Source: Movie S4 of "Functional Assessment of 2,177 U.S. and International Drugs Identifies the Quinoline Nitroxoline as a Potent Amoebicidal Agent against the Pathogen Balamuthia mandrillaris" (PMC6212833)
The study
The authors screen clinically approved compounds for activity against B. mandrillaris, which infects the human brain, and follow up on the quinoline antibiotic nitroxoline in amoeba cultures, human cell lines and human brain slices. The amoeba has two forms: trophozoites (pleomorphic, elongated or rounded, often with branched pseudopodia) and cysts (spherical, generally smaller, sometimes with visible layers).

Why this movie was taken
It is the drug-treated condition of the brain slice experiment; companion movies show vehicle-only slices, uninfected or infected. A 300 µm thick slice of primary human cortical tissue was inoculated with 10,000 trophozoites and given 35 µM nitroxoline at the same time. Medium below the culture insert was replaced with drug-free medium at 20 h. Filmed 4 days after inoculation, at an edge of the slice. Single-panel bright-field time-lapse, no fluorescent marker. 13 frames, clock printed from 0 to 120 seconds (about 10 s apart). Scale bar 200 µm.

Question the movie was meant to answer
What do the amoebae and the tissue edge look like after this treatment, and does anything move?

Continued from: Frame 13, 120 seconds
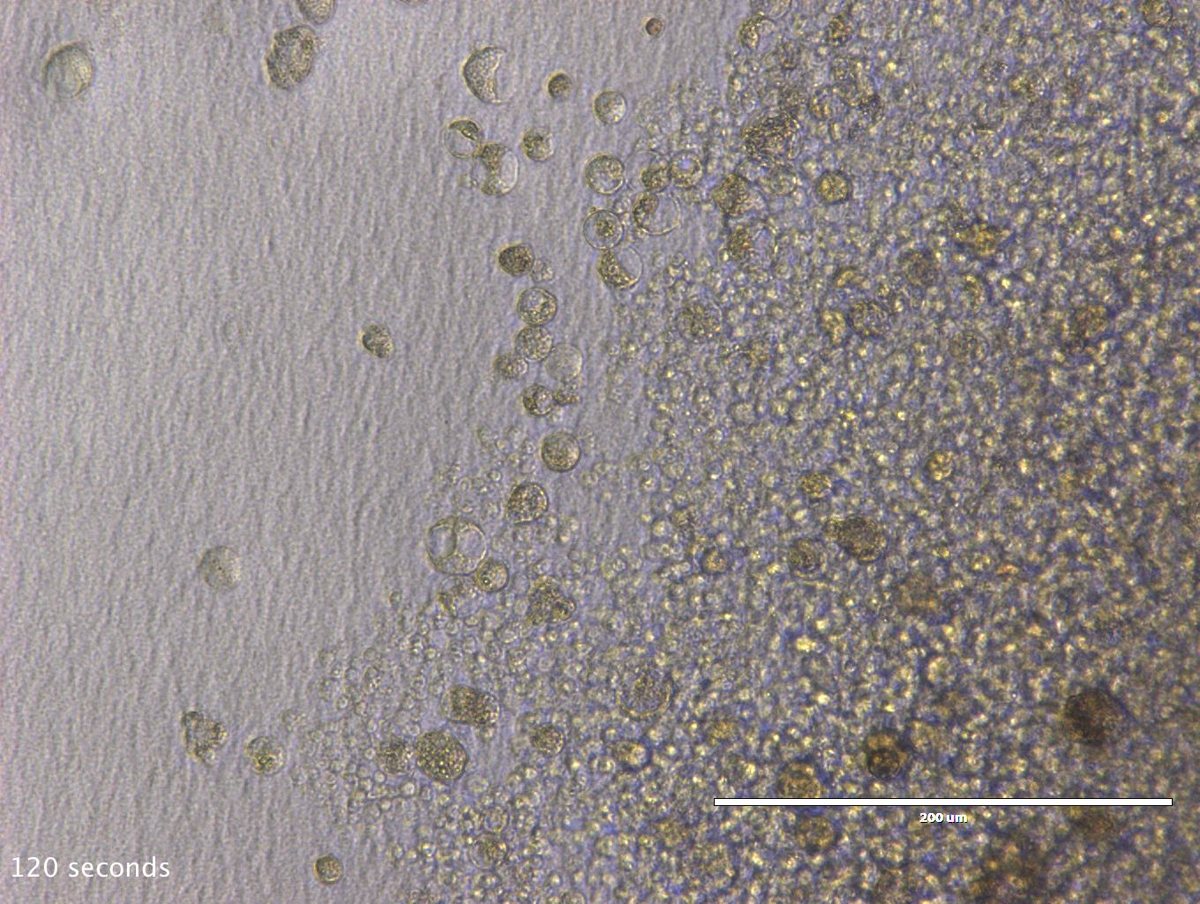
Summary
Balamuthia trophozoites normally crawl with pseudopodia and feed on host cells; under stress they can encyst as walled, dormant cells. Here, four days after inoculation and about three days after the switch to drug-free medium, the presumed amoebae are mostly rounded from 0 seconds, lining the cortical margin. Dark granular cells over the tissue may also be amoebae, although the uninfected companion slice contains a few similar bodies. Many margin cells have granular cytoplasm packed beside a clear compartment, suggesting degeneration, a large vacuole or a protoplast retracted from a cyst wall. From 0 to 120 seconds none visibly extends a pseudopod, crawls or engulfs a cortical cell. The clearest displacement is one margin cell that jumps about 5.5 µm toward the tissue between 20 and 30 seconds while its granular crescent turns, then settles within about 1 µm. Its touching neighbour and nearby border cells are disturbed in the same interval, so a local mechanical pull or slip is more likely than crawling. Most crescents keep their granules fixed, but a minority of cells reshuffle granules inside unchanged outlines. The cortex remains a dense mass with a loose fringe, creeping slowly inward as a sheet. Arrest of crawling is therefore clear at this timescale; its cause and reversibility are not.

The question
The amoebae look rounded and do not crawl, and the tissue looks continuous and dense, with a loose fringe but no visible ongoing destruction. Three things move: one margin cell, between 20 and 30 seconds, most likely passively; granules within some rounded cells; and the tissue as a whole, by up to about 1.2 µm over the two minutes. The untreated infected companion gives the contrast: branched trophozoites change shape and crawl, one advancing about 16 to 20 µm in two minutes, and no tissue edge remains. That contrast supports a protective effect of nitroxoline in these fields. The movie cannot separate cysts from dead cells, establish neuronal health, or show that the whole slice was cleared.

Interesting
The crescent-and-clear-compartment form recurs in several cells along the margin and persists from 0 to 120 seconds. It could mark failed encystment, swelling or blebbing death. Nitroxoline-treated Balamuthia in cerebral organoids had large empty spaces in the cytoplasm, some with fragmented nuclei (PMC11218984), and in culture formed structurally disrupted cysts (PMC12793457). I am confident of the form, not its cause. Cyst-wall staining, a membrane-integrity dye and electron microscopy could distinguish these, followed by regrowth in drug-free culture.

Granules rearrange every 10 seconds in a few margin cells, clearly in a teardrop-shaped one and a double-lobed one, while most crescent neighbours are unchanged. Brownian motion in fluid cytoplasm is the likeliest cause; residual living transport is possible. I am confident of the difference between cells, not of its meaning. Faster imaging with fixed-cell and energy-depletion controls, paired with a viability dye, would test it.

The tissue creeps inward steadily, about 0.6 µm per minute near its border and less deeper in, while the margin cells stay put. Relaxation of the slice, contraction by surviving host cells or slow focus drift in thick tissue could explain it. The displacement is clear, the cause uncertain; imaging through focus with substrate markers would sort them.

The rounded cells range from about 7 to 26 µm across. This could reflect a mixture of cysts, swollen trophozoites and some rounded human cells. The spread is clear; the identities are uncertain. Amoeba-specific antibody with human nuclear and cyst-wall markers would sort them.

